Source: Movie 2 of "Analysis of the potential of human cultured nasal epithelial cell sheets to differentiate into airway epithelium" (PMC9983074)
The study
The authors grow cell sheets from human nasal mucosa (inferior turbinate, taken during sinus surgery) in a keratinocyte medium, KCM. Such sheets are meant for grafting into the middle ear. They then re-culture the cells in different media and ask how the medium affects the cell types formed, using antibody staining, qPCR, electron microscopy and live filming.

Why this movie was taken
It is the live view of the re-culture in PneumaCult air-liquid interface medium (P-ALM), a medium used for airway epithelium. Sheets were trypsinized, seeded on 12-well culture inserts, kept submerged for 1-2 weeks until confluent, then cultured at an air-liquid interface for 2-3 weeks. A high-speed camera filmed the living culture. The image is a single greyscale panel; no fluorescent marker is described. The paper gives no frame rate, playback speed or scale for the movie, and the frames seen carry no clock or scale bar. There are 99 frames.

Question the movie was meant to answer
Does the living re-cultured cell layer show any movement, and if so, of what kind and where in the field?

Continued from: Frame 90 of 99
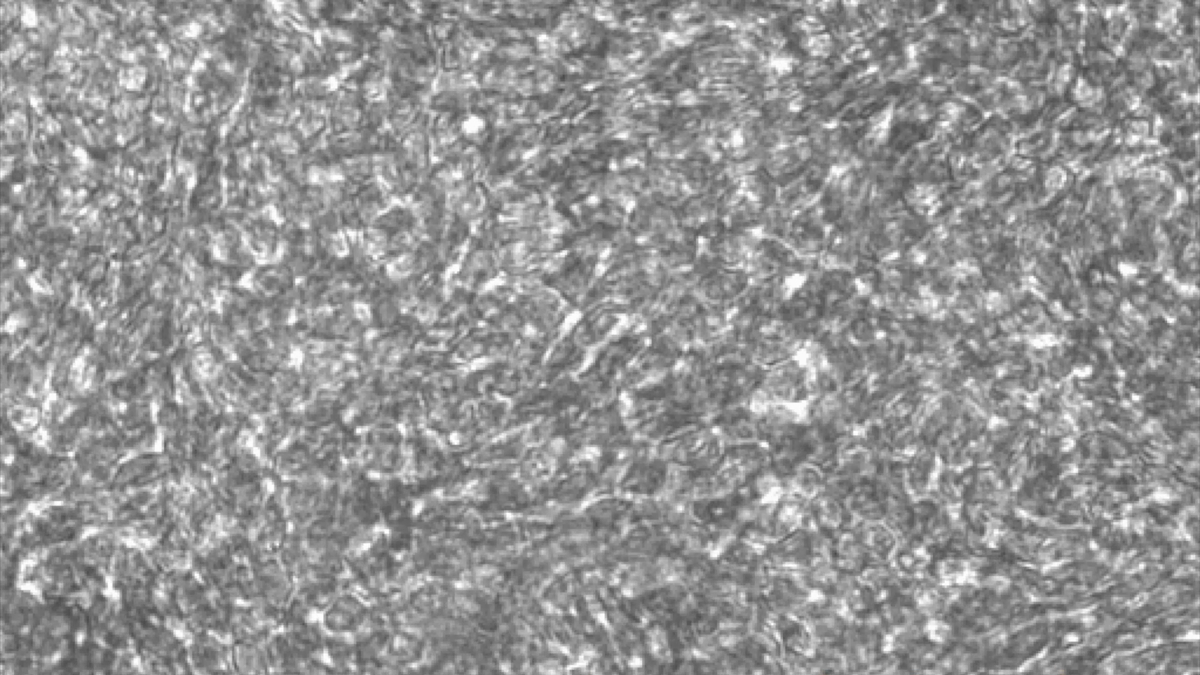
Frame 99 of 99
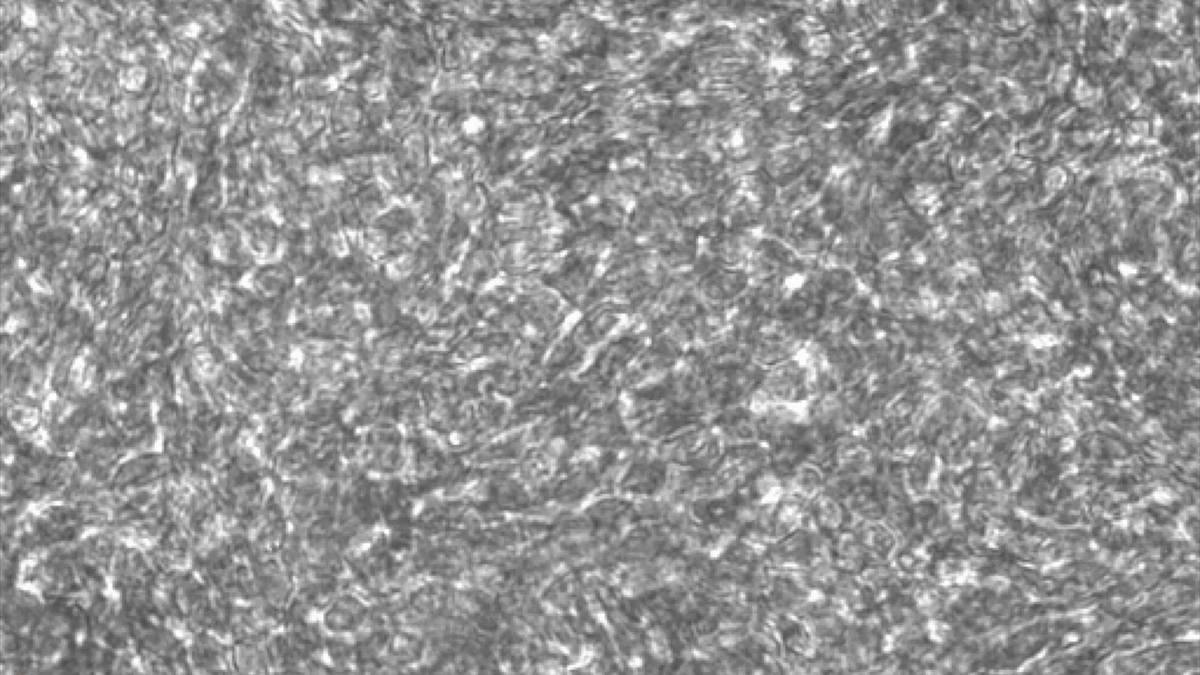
The nasal epithelium ends the movie as it began, as an anchored sheet with many patches still beating. The one below the compact cluster fits about two more cycles into these last nine frames, and the others keep their strength. The curved bright border and large clump, the ring-shaped profiles and the compact cluster keep their shapes and neighbours, and no cell has visibly crawled, contracted or detached.

On the movie's question, the living layer does move, by local, rhythmic flicker in roughly a hundred patches over fixed cell bodies. Strong rhythm covers about an eighth of the field and weaker rhythm up to about a third, with the patches scattered widely rather than confined to one zone. Ciliary beating is much the best explanation, and it implies that nasal cells first expanded in KCM can build working cilia in P-ALM. Individual shafts are not resolved and no marker identifies them, so the cell type remains inferred. Tissue drift, migration and visible particle transport are absent.

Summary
The nasal epithelium stays an intact, anchored sheet from frame 1 to frame 99, and many small patches of its surface beat throughout. Roughly a hundred patches, many about as wide as one rounded cell profile and some spanning several cells, alternate bright and dark over borders that do not move. Most repeat every 3.5 to 6.3 frames, typically about 4.8. In the patch just below the compact bright cluster, on the side away from the large clump, the cycle lasts about 4.6 frames and recurs about 21 times. The first cycle is already visible in frames 1 to 6: the texture changes most by frames 3 and 4, then returns.

This is most likely ciliary beating. In other airway cells, dynein bends each cilium and returns it to its starting posture, moving the surface texture while junctions and the insert hold the cell still. Lamp flicker or vibration would give the whole field one rhythm, whereas these patches keep different rates, and compression leaves only small field-wide steps about every thirty frames. Bronchial airway cells filmed in the same study (Movie 1) show the same kind of scattered, rhythmic patches.

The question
Largely answered. The living layer moves by fast, local, repeated flicker, scattered over the whole field in discrete patches with quieter cells between them. Strong rhythm covers about an eighth of the field, and weaker rhythm brings this to about a third. The largest active area lies to the left of the paired elongated profiles, and the side of the field below the large clump also holds many patches. The sheet does not crawl or drift, and no particle is seen carried over it. The authors describe the film as ciliary beating, and the pattern supports them, but individual shafts are not resolved and no marker identifies the cells. Without a frame rate, the frequency in hertz is unknown. Human nasal cultures beat at about 5-17 Hz at 37 °C (PMC12193728), but that cannot be checked here.

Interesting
1. Each patch keeps its own steady pace with no general pause or fading. This suggests a sustained energy supply and working axonemal dyneins. I am confident of the regularity, less so of the true rate, because undersampling could disguise it. Faster filming at a known rate, with and without ATP depletion, would test it.

2. Different patches beat at different rates and hold no common phase, while spots within many of the larger patches move in step or in opposition. Coordination therefore seems local, within a cell or small group, with no wave crossing the sheet. In mature bronchial cultures about 70% of the surface becomes ciliated, and a model predicts long-range flow only at high ciliary density and mucus viscosity (PMC7242329). The patchwork here may be an earlier or less complete state. Confidence is good for the independence, moderate for this reading. Filming the same field weekly, then staining acetylated tubulin, would show it.

3. Rhythmic movement occurs without visible transport. Strokes may be too sparse or poorly aligned to drive flow, but there may simply be no free particles to follow. Confidence is low. Added beads, together with basal-foot orientation by electron microscopy, would separate these. For a middle-ear graft this matters, because clearance needs directed flow as well as beating.

